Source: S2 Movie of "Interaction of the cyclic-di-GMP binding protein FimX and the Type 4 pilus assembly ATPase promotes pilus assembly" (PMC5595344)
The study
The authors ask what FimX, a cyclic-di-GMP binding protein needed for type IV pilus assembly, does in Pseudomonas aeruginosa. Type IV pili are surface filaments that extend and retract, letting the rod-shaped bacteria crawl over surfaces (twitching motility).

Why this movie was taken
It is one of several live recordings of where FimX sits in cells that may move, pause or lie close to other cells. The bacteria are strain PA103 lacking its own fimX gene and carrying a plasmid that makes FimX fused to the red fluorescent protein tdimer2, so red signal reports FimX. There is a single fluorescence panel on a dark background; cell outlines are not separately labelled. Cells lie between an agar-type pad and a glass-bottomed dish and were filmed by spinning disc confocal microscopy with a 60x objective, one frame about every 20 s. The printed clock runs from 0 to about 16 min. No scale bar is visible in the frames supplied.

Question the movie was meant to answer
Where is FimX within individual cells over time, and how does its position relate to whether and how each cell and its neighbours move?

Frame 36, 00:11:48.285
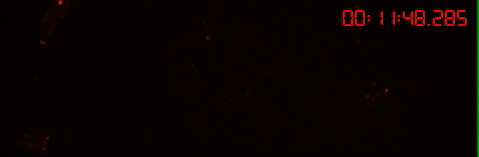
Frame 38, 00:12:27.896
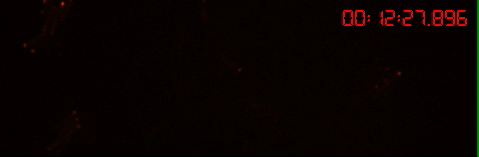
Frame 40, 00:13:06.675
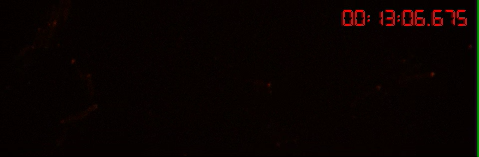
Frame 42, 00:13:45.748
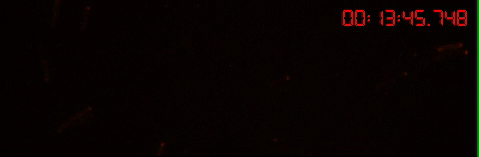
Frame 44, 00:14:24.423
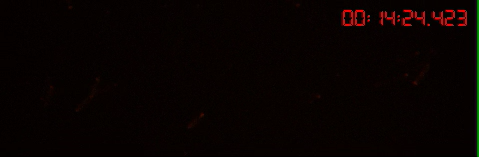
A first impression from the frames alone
Late cells appear to turn onto courses used minutes earlier by other cells, suggesting trail following. Frames: by eye, the solo cell's sharp turn brings it onto a line close to and parallel with the one the dim group and its faint bodies took around frames 35-38, roughly three minutes earlier. The isolated runner likewise bends after frame 47 to run nearly parallel with, and close to, the path of the lower-edge group at frames 33-38. Established: twitching P. aeruginosa can follow furrows in gel interfaces and exopolysaccharide deposits. Inference: a physical or chemical trail may set direction while FimX marks the pulling pole, which would explain sharp turns without a neighbour. I estimated two coincidences from contact sheets, so chance is a real possibility.

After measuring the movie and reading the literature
Late cells retrace earlier paths, possibly by chance
Two of two named crawling bacteria do end up on ground that other cells crossed three to five minutes earlier, but tests across the whole movie could not show that this happens more often than chance.

Tests come first. Showing trail following would need an image of the gel surface, a matrix mutant or stiffer pad, and an independent movie; none is available. S4 is the same recording as S2, and S1 and S3 contain no clear later return by an unrelated cell. The statistical tests I could run did not establish it.

The overlaps themselves are real in 2 of 2 named cells. A bright lone cell turns by about 66 degrees between frames 45 and 46 and settles on the line a dim group took 10-12 frames earlier, its distance falling from 57 to 1.6 px against a body near 17 px. The runner ends 2.7 and then 4.0 px from another group's path, 12-14 frames old, but its bend is one step. The mid-field strip had also been used at frames 3-12.

Seven later movers were hand-tracked; five met an old path; three ran along it for 2-4 frames and two left. Twelve of 74 track points lie near old paths, against 6.8-9.9 expected under three nulls (p=0.10-0.28). That test would find two complete followers (power 0.99) but one only 38% of the time, and short joins less. Two-frame joins are slightly in excess (four tracks against 1.6-2.6, p=0.03-0.11), yet one of the four is a leaver. Automatic revisits equal chance, with a failed positive control in the sparse region. Turns go toward old paths in 8 of 12 hand cases, two of them ending over 20 px away, and in 28/46, 23/34, 31/55 and 24/40 automatic ones; synthetic followers give 0.89 and random paths 0.55. The low rotation fractions for the chosen events (0-0.06) are post hoc, and the runner over frames 40-49 gives 0.57.

The three that joined came in at about 9-40 degrees, the two leavers at 84-89. A groove would do this, but so would geometry.

The lone cell's turn may need no trail. FimX is nearly equal at both poles at frame 46, then favours the front, as in the paper's pause-and-resume description. But the poles were already fairly even at frame 45, and their identity is lost over 20 s, so reversal is unproven.

Fig 1, S1 Fig, S1 Table and the text passages read do not treat path reuse. The pad is gellan, where furrow following by this species is known (PMC5253354; PMC4306409).

Verdict: the overlap is seen, its cause is untested; chance about 60%, trail or topography about 30%. If following is real here, it is a known behaviour.

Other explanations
A/B. Guidance by a furrow or deposited polymer left by earlier cells (A), or by pre-existing topography (B): about 30% together, not separable here. For: the pad is 1% Gro-Gellan; furrow guidance at gellan interfaces is published; 3 of 5 encounters join, coming in at about 9-40 deg, while the 2 that leave came in at 84-89 deg. Against: five encounters only; no excess of near-path points; partial joins; polymer and furrow never imaged.
C. Reversal, slingshot or re-polarisation produces solo's sharp turn. Explains the turn (1 cell), not the overlap, and is compatible with any cause. For: in f46 one pole lies at (232,91) on the extrapolated old heading and both poles are similarly bright (SNR 49.5 and 46.0), then front/rear 55.5/39.3, 41.7/19.3, 66/11. Against: the poles were already fairly even in f45 (41.7/33.9), and pole identity is lost over 20 s and about 40 px, so a simple curved run with no reversal fits too.
D. Dim or unlabelled neighbours steering the cell (about 10%). Faint bodies exist elsewhere; no brightfield. A faint spot near (245,84) in f46-49 does not move and could equally be a compression remnant.
E. Drift or codec artefact producing the overlaps: under 3%.

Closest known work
Nearest opened: PMC5253354: P. aeruginosa twitching at a gellan interface forges furrows that guide later cells, and fabricated furrows direct movement. Same: species, pili, gellan-solid interface, later cells on earlier paths. Differs: strain PAK, dense biofilm, demonstrated furrows, no FimX.
PMC4306409 (opened): review of furrow stigmergy and Psl trail recruitment; no FimX.
PMC9075953 (opened): maps visited surface by single-cell tracking and cites Psl trails; flow cell, PAO1.
PMC10519157 (opened): isolated cells at an agarose-glass interface, spontaneous and collision reversals, PilG recruiting FimX and PilB; covers the re-polarisation rival without trails.
PMC3710876 (original furrow paper): not available. Zhao 2013 (Psl trails): seen only as a citation. PMC4263163 (slingshot): abstract only.
Left as new: nothing demonstrated; only the untested link between incoming angle, joining and FimX state.

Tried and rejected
Foci revisit test as proof of no effect: rejected, its positive control failed in the sparse region. Single-event rotation fractions as p-values: rejected, events were picked after the fact and the mask is contaminated. Two-frame join count (p=0.03-0.11) as proof of following: rejected, several statistics and nulls were tried and fan2 is a leaver. Rightcell as a clear counterexample (my first version): narrowed; it is about 5 px from an old path only at a lag of just under 6 frames and has no near points at lag 6. S4 as replication: rejected, identical pixels. Solo's turn as a definite pole reversal: left open.

